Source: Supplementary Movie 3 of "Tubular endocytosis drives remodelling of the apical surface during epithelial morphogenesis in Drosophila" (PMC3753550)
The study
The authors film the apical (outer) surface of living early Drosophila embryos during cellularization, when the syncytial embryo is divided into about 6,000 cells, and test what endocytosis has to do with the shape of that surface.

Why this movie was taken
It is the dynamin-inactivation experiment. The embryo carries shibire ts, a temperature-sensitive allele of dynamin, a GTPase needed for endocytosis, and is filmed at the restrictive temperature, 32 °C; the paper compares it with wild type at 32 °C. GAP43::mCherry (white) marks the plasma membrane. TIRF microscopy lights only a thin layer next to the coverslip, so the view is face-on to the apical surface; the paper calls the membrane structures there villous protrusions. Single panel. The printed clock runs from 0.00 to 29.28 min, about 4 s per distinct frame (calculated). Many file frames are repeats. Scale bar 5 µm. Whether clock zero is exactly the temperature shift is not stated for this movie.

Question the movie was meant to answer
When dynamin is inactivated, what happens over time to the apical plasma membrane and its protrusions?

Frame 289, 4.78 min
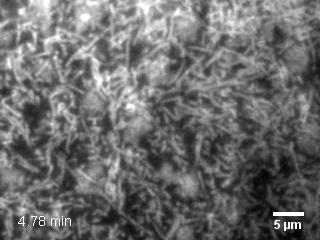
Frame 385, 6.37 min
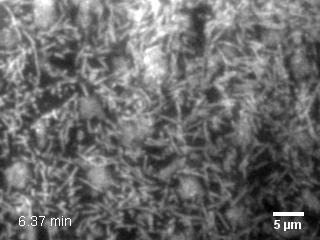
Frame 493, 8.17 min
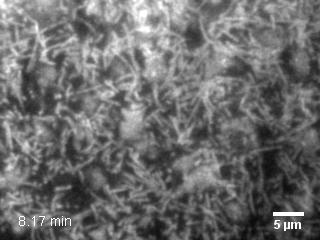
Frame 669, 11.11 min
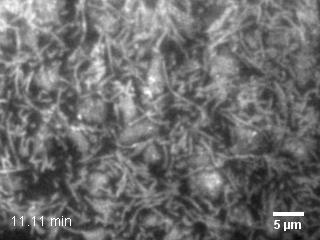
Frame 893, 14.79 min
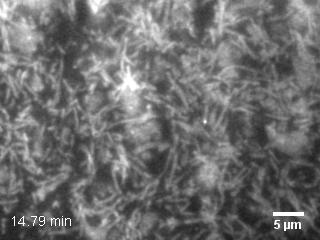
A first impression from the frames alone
Two smooth patches may be single sites held for over 20 minutes, not domains that keep forming anew. Frames: across the contact sheets a smooth patch recurs at a slowly shifting lower-right position from about 4.8 min to 28.4 min, moving roughly 5-7 µm in all. A second recurs near the middle from about 4.8 min to 26 min with less displacement. Each dims, is crossed by villi or changes width, but the site is found again in most sampled frames. The villi around them rearrange within seconds. The notes treated patches mostly as coming and going, and consolidating after 20 min. Inference: a cortical structure under the villi, such as a nuclear bud or a cell-sized dome touching the coverslip, could fix these sites, with late consolidation being better exposure of old sites. Only some of the expected nuclei would show a patch, so contact would have to be selective. Identity between sampled frames is not proven.

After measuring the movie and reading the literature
A few smooth patches persist among churning villi
In one dynamin-blocked fly embryo, two smooth spots on the outer surface could be followed for more than 20 minutes while the finger-like projections around them rearranged within seconds; most other bright spots were short-lived, and what holds these two in place was not tested.

What was not tested comes first. No marker shows nuclei or cell borders, no wild-type movie at 32 °C is in the set, and there is one mutant embryo. The cause of the patches is therefore inferred.

What is seen: during cellularization the embryo's surface is a lawn of villi. With dynamin blocked the paper reports that they are not withdrawn. In this lawn the fine pattern loses most of its correlation in 30 s (0.63 to 0.22), while the smooth component keeps 0.63. Of 445 automatic tracks of smooth maxima, 15 lasted over 5 min and 4 over 10. Twenty randomly shifted versions gave none over 5 min. Most maxima, 414, lasted under 3 min, so lasting sites are a minority.

Both named sites belong to it. The lower-right patch is linked for 16.1 and then 9.4 min; the join near 20 min is one body in close frames, though two maxima appear once. It travels about 7.6 µm. The middle needs correction: two patches are stacked there. The lower one hardly moves, is linked automatically for 11.3 min and then followed by eye. It dims into the background range near 17 min and, after about 26.7 min, is a dark oval with a villus-lined rim in the same place.

Keeping place and rim while turning dark suits a dome sinking out of the thin lit layer better than a dissolving membrane domain. Wild type at the same temperature shows one smooth patch per cell (Fig. 1f), and shibire embryos at 32 °C have rounded cell profiles (Fig. 7b,d). I therefore favour tops of single forming cells, at about 55%. Against this, the lower-right patch moved about a cell diameter, so relay or merger remains possible, and the spacing test was not density-matched. Mounting relief may decide which cells are seen.

Late consolidation is only partly better exposure of old sites: the lower-right patch was larger late, but smooth regions fell from 25-27 to 10-17.

Wild-type Movie 1 had no track over 10 min and two or three over 5 per window, but temperature and stage differ, so no dynamin effect is claimed. Movie 2 shows fixed villus clumps.

The paper prints the patches unlabelled in Fig. 1h and, in the passages read, says nothing of their persistence. Villus-poor cap centres are known (PMC12839969). What is left is modest: two lasting smooth sites in one dynamin-blocked embryo.

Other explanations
1. Patches form and dissolve afresh: FOR, 414 of 445 tracks last under 3 min; fixed-position recurrence reaches chance by 15-20 min. AGAINST for the two named sites, scrambled data give no track over 5 min and dense frames show continuity. About 5% for the two sites; open for the rest.
2. Relay or merger between neighbouring patches (LR): FOR, two maxima at f1195, a second patch about 4 µm away at f290-430, net travel 7.6 µm. AGAINST, one smooth body in close frames. About 20%.
3. Mounting or vitelline relief, or illumination columns: FOR, bright patches stack near x~125 and x~225; Methods press the embryo under agar. AGAINST as sole cause, the two columns move in opposite directions. About 10%.
4. Persistent membrane or actin domain: FOR, a single membrane channel cannot exclude it. AGAINST, the middle disc inverts contrast in place. About 10%.
5. Nuclear bud under the membrane: not separable from the cell-top reading here.
Drift and repeated frames do not explain the persistence.

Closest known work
PMC3753550 (opened): nearest. Same movie; wild-type smooth areas are called flattened membrane and appear unlabelled in shibire. Left as new: following two of them in time.
PMC12839969 (opened, passages): villi mainly at the periphery of caps over nuclei; longer and more protrusions in shibire. Fixed syncytial embryos, so no persistence.
PMC4359736 (opened, passages): membrane compartment over each nucleus, GAP43 compartmentalization lost in shibire. Different stage and assay.
Nothing found tracking smooth patches in shibire cellularization (7 searches, open-access only).

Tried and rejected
Fixed-position recurrence: chance by 15-20 min; penalises moving sites. Path optimiser against random anchors: about 10% of random anchors score as high, so it does not discriminate; it was not used as evidence of persistence. Greedy tracking jumped between the two middle patches. Poisson spacing replaced by surrogates, still not density-matched. Field coverage includes villus clumps. Wild-type comparison is unmatched, so no mutant effect is claimed.

